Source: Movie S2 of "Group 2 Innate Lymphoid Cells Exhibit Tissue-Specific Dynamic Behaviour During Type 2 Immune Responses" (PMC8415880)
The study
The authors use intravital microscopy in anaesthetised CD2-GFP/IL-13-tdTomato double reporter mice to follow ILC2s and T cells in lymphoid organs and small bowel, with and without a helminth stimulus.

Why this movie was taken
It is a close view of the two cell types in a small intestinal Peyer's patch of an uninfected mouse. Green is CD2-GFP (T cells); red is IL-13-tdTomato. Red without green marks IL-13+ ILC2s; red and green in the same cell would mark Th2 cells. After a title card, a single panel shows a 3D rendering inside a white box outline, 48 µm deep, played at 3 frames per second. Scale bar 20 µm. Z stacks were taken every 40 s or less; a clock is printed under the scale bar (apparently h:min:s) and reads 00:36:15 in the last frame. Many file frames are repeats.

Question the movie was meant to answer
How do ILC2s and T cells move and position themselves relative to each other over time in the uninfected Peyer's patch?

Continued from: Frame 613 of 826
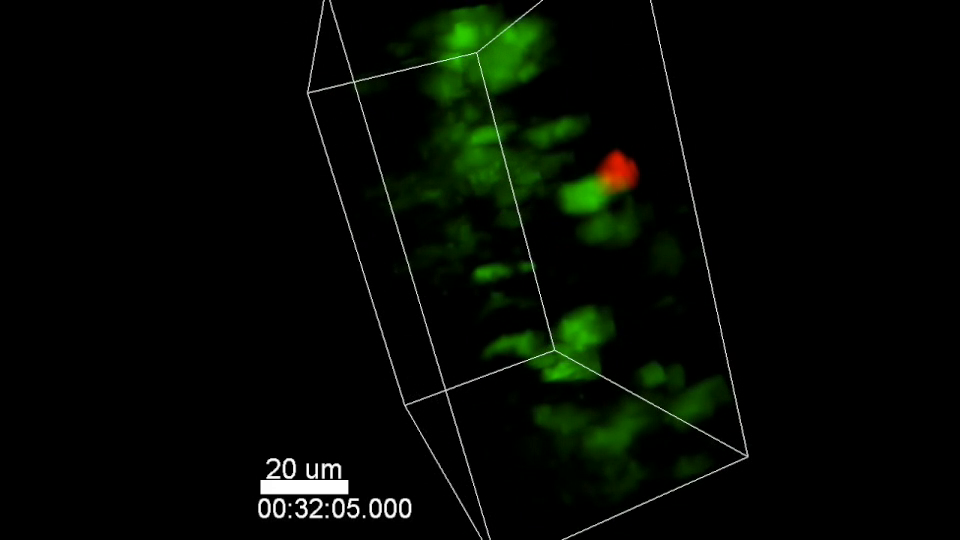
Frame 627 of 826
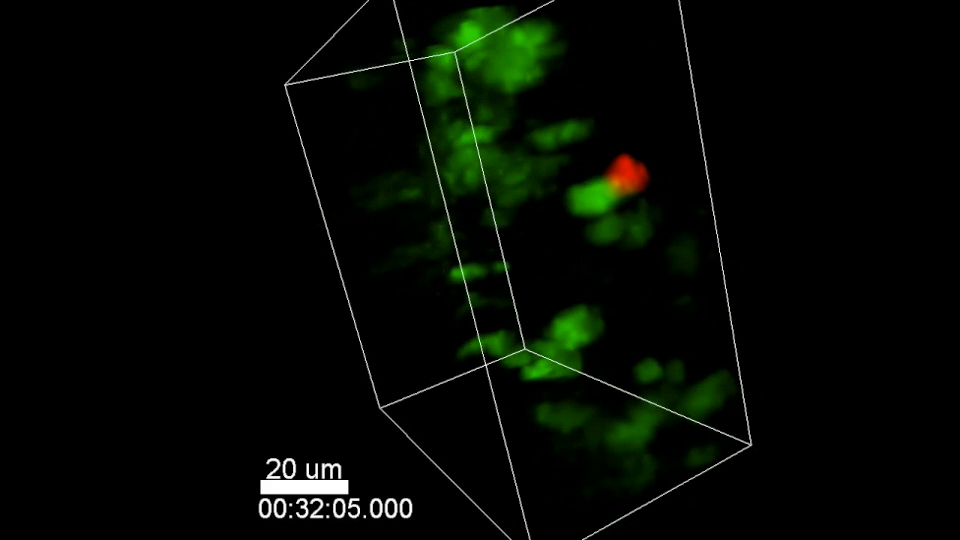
The ILC2 and its T-cell partner remain at the same instant, 32:05, so nothing has migrated, reshaped or signalled. The view is swinging back along the path it came by and now repeats the earlier side view, with the same spacing of about 9 µm and the same closed junction. Two apposed cells remain the best reading, within the limits of resolution, but with no more support than before.

Just below the pair, the fainter GFP signal separates again into two lobes, as it did on the way out. These are two T cells with different recent histories: one has sat behind the partner since 25:00, while the dimmer one approached only in the last minutes before the hold. The ILC2 therefore sits beside a loose group of at least three T cells, one resident beside the partner and one newly arrived, with only one apparently touching the ILC2.

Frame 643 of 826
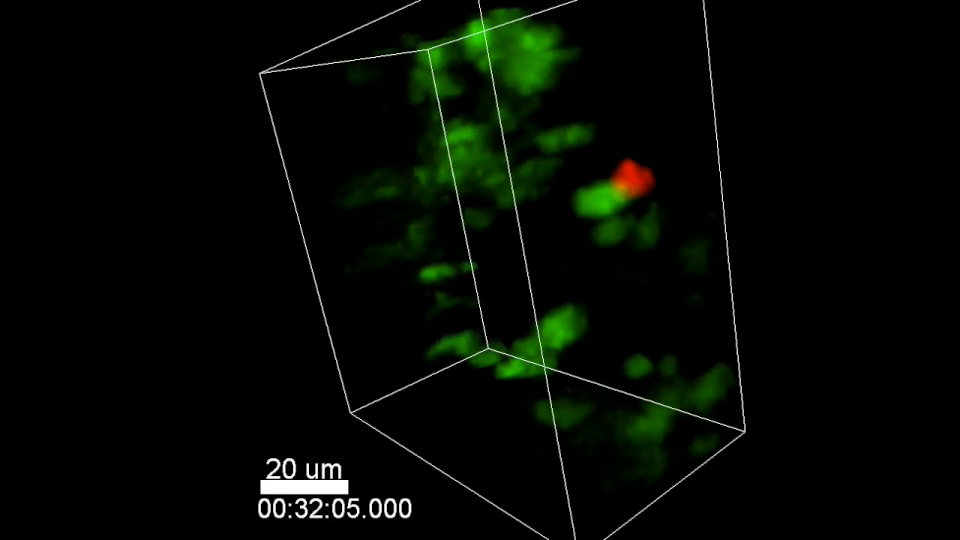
The ILC2 and its T-cell partner are still held at 32:05, so nothing has migrated or reshaped, and the likely contact has not lengthened. The returning view repeats an angle already seen, so the closed border and the spacing of roughly 9 µm are not fresh evidence; they leave two apposed cells as a better fit than one Th2 cell, as before.

The two fainter T cells below the pair again stand clearly apart. The newly arrived one lies about 12 µm from the ILC2, centre to centre, and stayed at nearly that distance throughout the outward turn, so it probably lies at a similar depth, with dark space between them. The ILC2 therefore appears to touch one T cell, selectively or by chance, within a loose group; a single instant cannot say which.

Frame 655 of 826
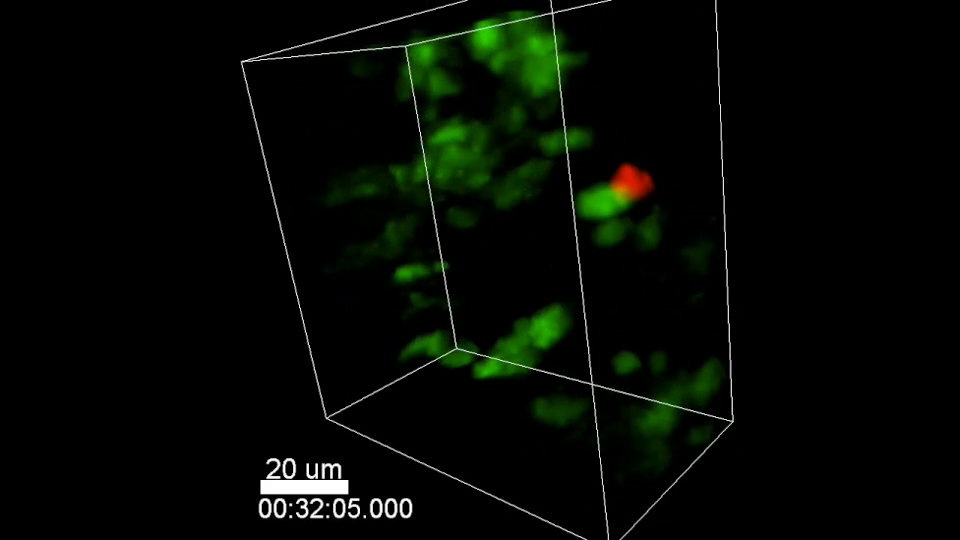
The ILC2 and its T-cell partner are still held at 32:05, so neither has moved or reshaped, and the association has gained no time. The pair's spacing falls to about 8 µm only because the view is returning to the angle from which they were first seen, with the line between their centres tilting back toward the viewer. The border stays closed, as it did when this angle was passed before.

The same holds for the surrounding T-cell zone: its mass opens again into distinct bright bodies, which shows that part of the apparent crowding is T cells stacked in depth. The elongated T cell nearest the pair keeps a distance of about 16 µm from the ILC2 with dark space between, so it is a neighbour rather than a second contact.

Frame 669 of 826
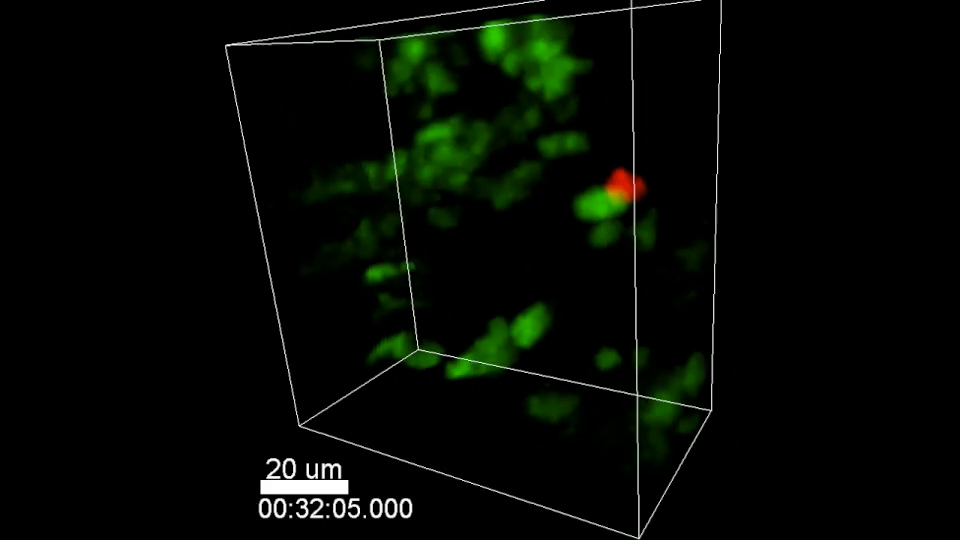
The ILC2 and its T-cell partner are still held at 32:05, so neither has migrated or reshaped, and the association has gained no time. The view has almost returned to where it began, so nothing here is an independent test. The centres draw together in projection, from about 8 to 7 µm, because the line joining the two cells tilts toward the viewer. Part of the tdTomato–GFP overlap at this angle is therefore superposition, and the case for two apposed cells rests on the more side-on views.

Across the sparse area below the pair, the bright T cell stands apart again from the elongated GFP mass behind a narrow notch. It has been a separate cell since 25:00, and only the turned view merged them. Dark space still separates the elongated T cell nearest the pair from the ILC2, leaving one likely T-cell contact.

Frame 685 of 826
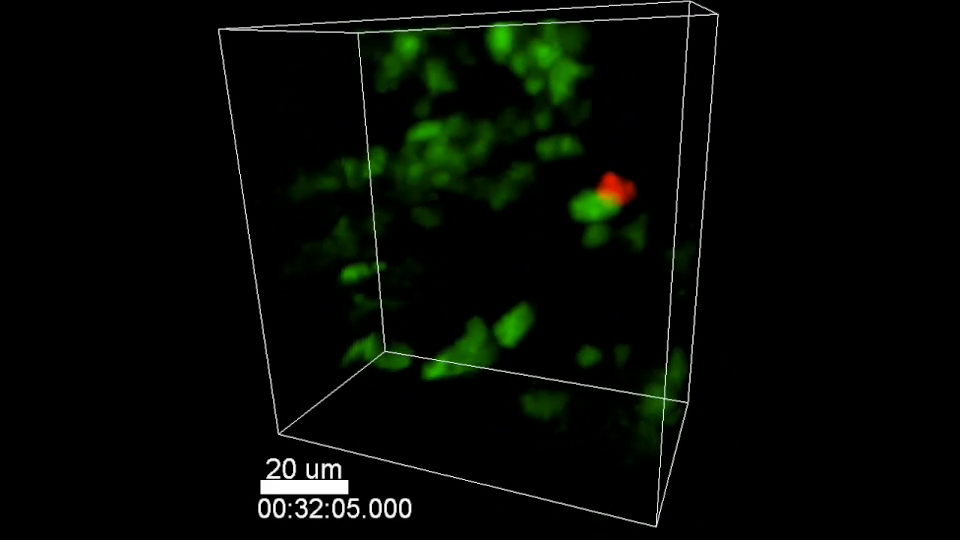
The ILC2 and its T-cell partner are still held at 32:05, so neither has migrated or reshaped, and the likely contact has gained no time. The view is back at almost its original angle, where the pair is foreshortened to about 6.7 µm between centres, and the overlap at the border cannot by itself distinguish touch from superposition. Each cell still keeps most of its body in its own marker, so a Th2 cell remains unlikely.

The ILC2's blunt lobes are visible again because this repeats the view in which they were first seen; it does not confirm them independently. The arrangement to carry into restarted time is therefore simple: one ILC2 abutting one T cell, a fainter T cell settled behind that partner, and a newly arrived dim T cell about 11 µm from the ILC2's free side.

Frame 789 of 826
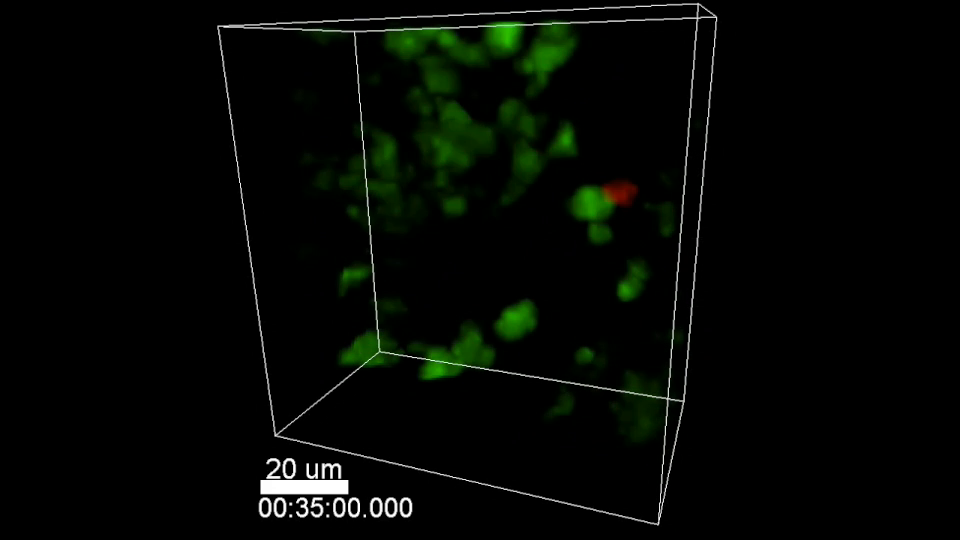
The ILC2 and its T-cell partner stay side by side as time restarts, while a second T cell makes a short visit to the ILC2's free side. The dim T cell that had been approaching slides up along the ILC2, abuts its free flank in projection at 33:20–33:45, is about 1 µm clear at 34:10 and more than 4 µm away by 34:35. If they touched, contact lasted a minute or less, the kind of passing encounter expected of a scanning T cell. This stretch is seen from one angle only, although the two had seemed to lie at similar depth at 32:05.

The first pair's likely contact has now lasted over five minutes (29:35 to 35:00) within ten as neighbours. By 32:30 the ILC2 has pulled in its lobes and rounded up; it then flattens into a blunt wedge pointing away from the partner and pivots slightly around it. Centre spacing stays near 6–6.5 µm, and the overlap patch shrinks unevenly.

tdTomato falls by about half, while T-cell GFP falls only by a fifth to a quarter. Such a stable protein is unlikely to be lost in three minutes, so bleaching or a depth shift is more probable than IL-13 locus shutdown.

A two-lobed T cell appears about 20 µm from the pair only in the 35:00 scan, so traffic can be fast, though the fainter T cell behind the partner stays.

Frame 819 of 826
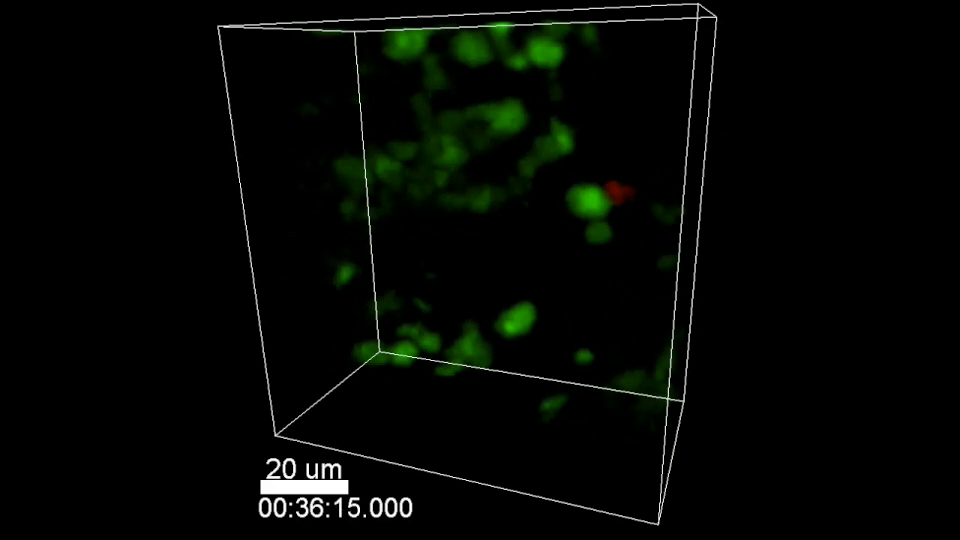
The ILC2 and its T-cell partner are still together as the record nears its end, giving nearly seven minutes of likely contact and at least eleven as neighbours. Both ends of that association are unseen, so these are minimum times, and this pair shows no clear separation to support the claim of brief contacts. Centre spacing stays near 6–6.5 µm, but the interface fluctuates. The overlap is little changed at 35:25 and widens modestly at 35:50, so the earlier shrinkage was not steady detachment. By 36:15 the T cell has rounded and the overlap is a thin edge at most, perhaps the start of release, although the faint ILC2 signal makes its edge hard to place.

The ILC2 becomes small, ragged and dimmer. Between 35:50 and 36:15 its partner's GFP brightens by about a tenth, but so does that of a distant T cell, so the partner's gain is no response to the ILC2. A shift in imaging depth could explain this better than bleaching, which cannot brighten cells; both may contribute to the tdTomato loss, and the apparent shrinkage may partly reflect dim edges dropping out.

The two-lobed T cell is gone by 35:25, having been seen in one scan only, probably passing through the volume. The faint neighbour and the bright distant T cell stay. Long pausing is thus not unique to T cells touching an ILC2, and signalling remains untested.

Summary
In a Peyer's patch, T cells search by crawling, while ILC2s respond to alarmins and neuropeptides; Peyer's-patch ILC2s can carry MHC class II, and ILC2s can use it in dialogue with T cells (PMC4148706). Here one IL-13-tdTomato ILC2 stays beside the same CD2-GFP T cell from 25:00 to 36:15. It withdraws a protrusion and flattens by about 27:30, tilts by 28:45, and closes end-on between 29:10 and 30:00. The markers then overlap only at the border, which fits two touching cells rather than one Th2 cell. Turning the frozen volume at 32:05 opens the spacing of their centres from about 6.5 to 9 µm, showing some superposition, but no gap appears. The turn then runs back through the same angles, adding nothing. After time restarts, a second T cell abuts the ILC2's free side at 33:20–33:45 and moves off by 34:35, while the first pair's interface shrinks unevenly to a thin edge. Other T cells move at about 7–8 µm/min in projection, although some stay put.

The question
The movie answers partly. The ILC2 creeps slowly: about 9 µm net over 11 minutes, roughly its own length, as it swings about 90° around a T cell that hardly moves (frames 243–826). It and this T cell remain neighbours for at least 11 minutes, with likely contact for nearly seven (frames 353–453 and 729–826). The outward turn (frames 453–543) supports close apposition, most convincingly where the pair is most side-on (frames 511–543); frames 599–685 repeat it. The title card's "briefly" is not demonstrated by this pair, whose start and end are unseen. The passing T cell does fit a brief encounter, of a minute or less (frames 749–785), though its contact is judged from one angle. One ILC2, without an infected comparison, cannot establish typical behaviour, and no signalling is measured.

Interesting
First, the ILC2 pivots around its partner, then holds one end against it while its free side keeps changing shape. This could mean adhesion with actin-driven probing, or confinement in tissue. I am fairly sure of the behaviour, unsure of the cause. Blocking integrins such as LFA-1, or imaging F-actin and stroma together, would separate these.

Second, the same ILC2 meets one T cell that stays and one that passes. The difference could lie in the T cells, for instance antigen recognition, or in local retention: a fainter T cell behind the partner and a bright distant one also stay without visible ILC2 contact. Confidence is moderate for the contrast, low for its cause. Labelling dendritic cells and stroma, adding a calcium reporter in T cells, and comparing dwell times near and far from ILC2s would test this.

Third, the ILC2 loses about half its tdTomato signal between 32:05 and 35:00 and then becomes ragged, while T-cell GFP falls less and partly recovers at the end. Bleaching and a shift in depth are both likely; cell damage is possible, and locus shutdown unlikely. Confidence in the cause is low. Lower laser power, a second stable ILC2 label and a death dye would discriminate.

